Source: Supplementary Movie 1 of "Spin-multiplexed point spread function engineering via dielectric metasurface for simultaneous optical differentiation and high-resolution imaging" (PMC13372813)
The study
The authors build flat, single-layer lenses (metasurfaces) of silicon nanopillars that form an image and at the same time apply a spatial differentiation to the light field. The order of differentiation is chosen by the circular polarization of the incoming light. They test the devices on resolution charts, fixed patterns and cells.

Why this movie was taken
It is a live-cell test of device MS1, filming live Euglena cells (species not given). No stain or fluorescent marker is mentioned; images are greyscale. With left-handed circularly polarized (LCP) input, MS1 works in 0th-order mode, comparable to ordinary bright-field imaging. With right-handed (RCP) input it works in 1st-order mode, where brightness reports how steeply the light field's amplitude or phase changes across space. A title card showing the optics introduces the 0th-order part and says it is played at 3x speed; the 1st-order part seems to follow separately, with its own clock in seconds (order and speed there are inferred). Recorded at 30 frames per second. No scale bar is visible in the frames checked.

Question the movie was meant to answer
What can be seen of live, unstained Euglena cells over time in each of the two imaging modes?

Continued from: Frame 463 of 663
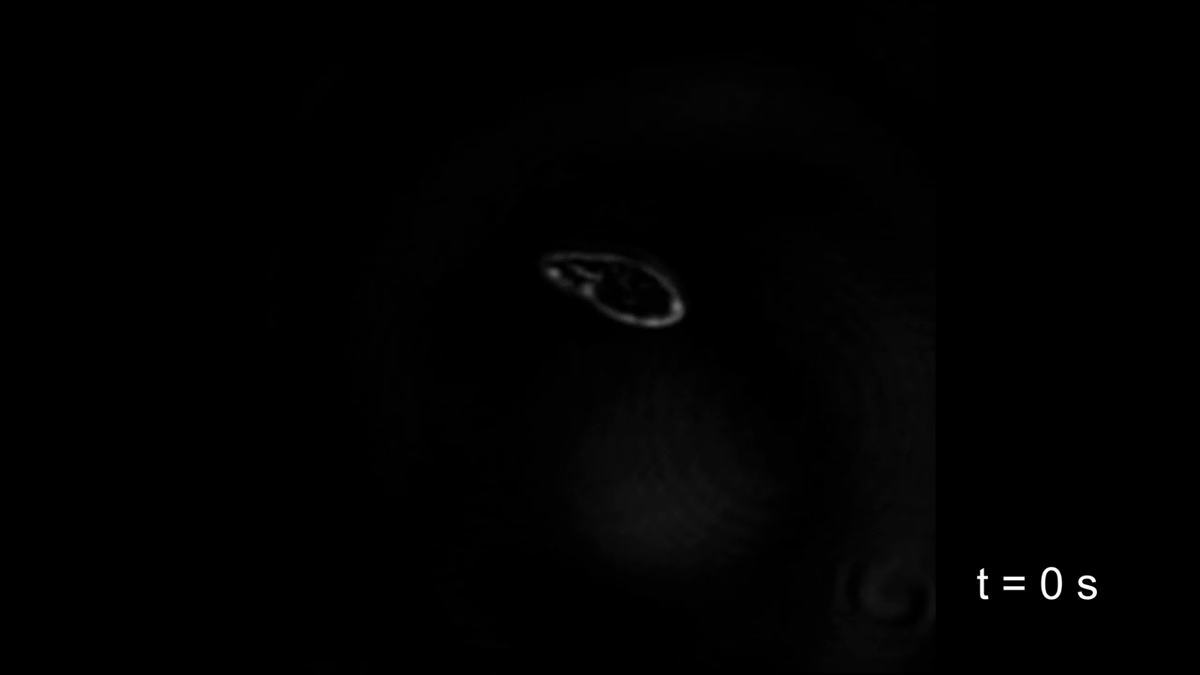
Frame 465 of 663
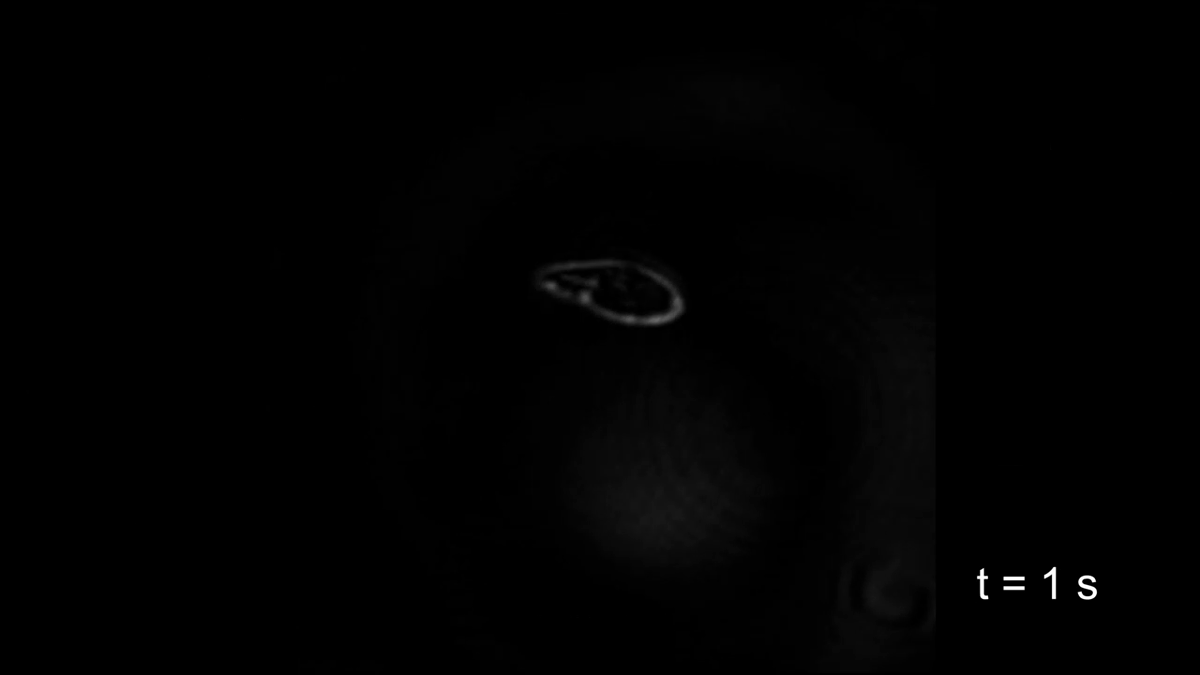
The Euglena goes on turning in the same direction as its last swing instead of rocking back. Its body turns by a further 8-10° within about 0.2 s of its own time, with most of the movement in the narrow end while the broad end moves less than half as far. That is faster than the metaboly strokes in the first clip, which took about a second or more, and length and teardrop shape are kept, so a whole-body turn by an unresolved flagellum remains more likely than a pellicle-driven contraction. The pivot now lies closer to the broad end than the middle, as it might if that end were loosely held, though a single step cannot show this.

The bright waist spot again turns with the body and stays on the same flank, so no full roll is evident. The ringed body drifts slightly without swinging, which continues to argue against shared rotation.

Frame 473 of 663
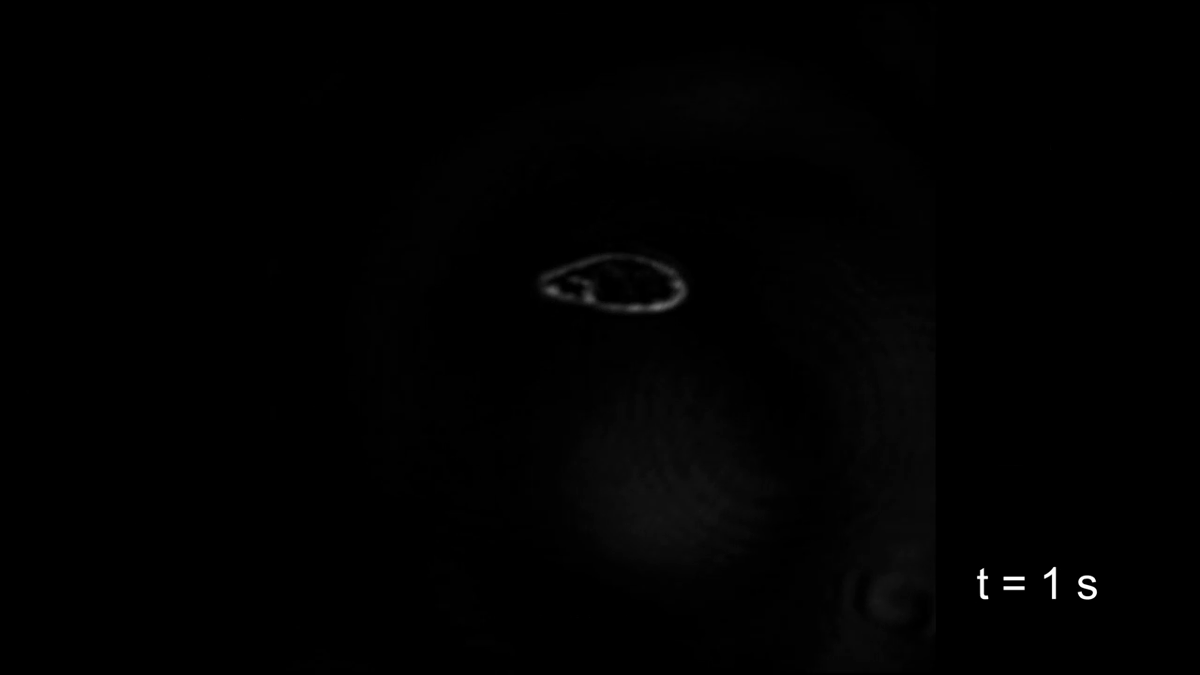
The Euglena keeps turning almost in place, but more slowly and about a different point. Its broad end swings through roughly 10° in two or more steps over about 0.8 s of its own time, while its narrow tip moves only slightly. Earlier the tip did most of the moving, so the pivot shifts along the body, and my suggestion that one end is held now looks less likely. A weakly beating, unresolved flagellum on a loosely confined cell could do this, as could small pellicle movements.

The body also changes subtly: the flank beside the narrow end becomes more convex, the notch at the opposite waist flattens, and the short edges beside the dense organelle mass join into a hook. A slight roll would present these structures at a new angle, though local pellicle sliding or shifting organelles could look the same. Length hardly changes, so no metaboly contraction has begun, and the ringed body barely moves, again arguing against shared rotation.

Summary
Euglena changes shape when its pellicle strips slide over one another, and it swims by beating a flagellum. Neither strips nor flagellum were resolved, so both mechanisms are inferred from outlines and paths.

In the 0th-order clip (clock 0-20 s), the in-focus cell performed metaboly. It rounded up near 1, 7 and 12-13 s and re-extended between, often pointing a new way; around 6-7 s it turned through about 210° while contracted. Its dense mass, probably chloroplasts and paramylon, closed over the paler end during rounding and uncovered it during extension. From about 15 to 20 s it swung, bent and straightened without fully rounding. Net travel was small and changed direction. Around 15-16 s an elongated out-of-focus Euglena entered from the edge of the field, turned sharply and swam past. A smaller oval body, probably another cell, kept its shape and drifted slowly with other out-of-focus bodies.

In the 1st-order clip (clock 0-20 s), a teardrop-shaped Euglena first rocked by about 10°, then turned further in one direction, nearly in place. The stepwise notes stop at frame 473; the later frames show it performing metaboly too. It rounded up near 3-4, 9-10 and 18-19 s and re-extended after each, with little net travel, and drew its narrow end into a neck at about 15-16 s.

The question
The movie answers it well for body shape and movement. The 0th-order clip shows repeated metaboly (frames 155-311), directed swimming (307-325) and bending (321-363). Absorbing contents appear as a nearly opaque mass, and the paler end shows some interior. The 1st-order clip (455-663) shows an almost closed bright margin around a mostly dark body, plus short internal edges near the narrow end, probably where packed organelles meet clearer cytoplasm. The margin stays traceable as the cell turns and rounds, so the outline can be followed through whole metaboly cycles. The margin is brighter on the same side of the field in both extended and rounded shapes, so that asymmetry probably comes from the optics, not the cell.

Metaboly is similar in the two modes: the in-focus cell shortens to a little over half its length, widens, and re-extends, about every 5-9 s. The modes were filmed separately, possibly on different cells, so they cannot show whether polarization affects behaviour. Flagellum, eyespot and pellicle strips were unresolved in both.

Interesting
1. Rounding may help a cell turn in little space. The 0th-order cell turned while contracted or re-extending, but later reoriented by bending alone. I am confident of the shape changes, less so of their function. Tracking outline and heading in many cells, at different chamber depths and light levels, would test this. Resolving the flagellum or eyespot would settle which end is anterior.

2. The in-focus cell swung by about 40° as the swimmer passed (frames 315-321). It had begun turning the same way before the close pass and kept turning after the swimmer left, so a self-driven turn is more likely than a push, although displaced fluid could have sped it up. This is one event, so confidence is moderate. Three-dimensional tracking of many passes with tracer beads, compared with solitary cells, would separate these.

3. The 1st-order cell's pivot shifted between its ends (frames 455-473) just before it contracted, arguing against one fixed attachment. Flagellar beating against loose confinement or small pellicle movements could cause it; confidence is low to moderate. High-speed imaging in deep and shallow chambers, with and without deflagellation, would test it.

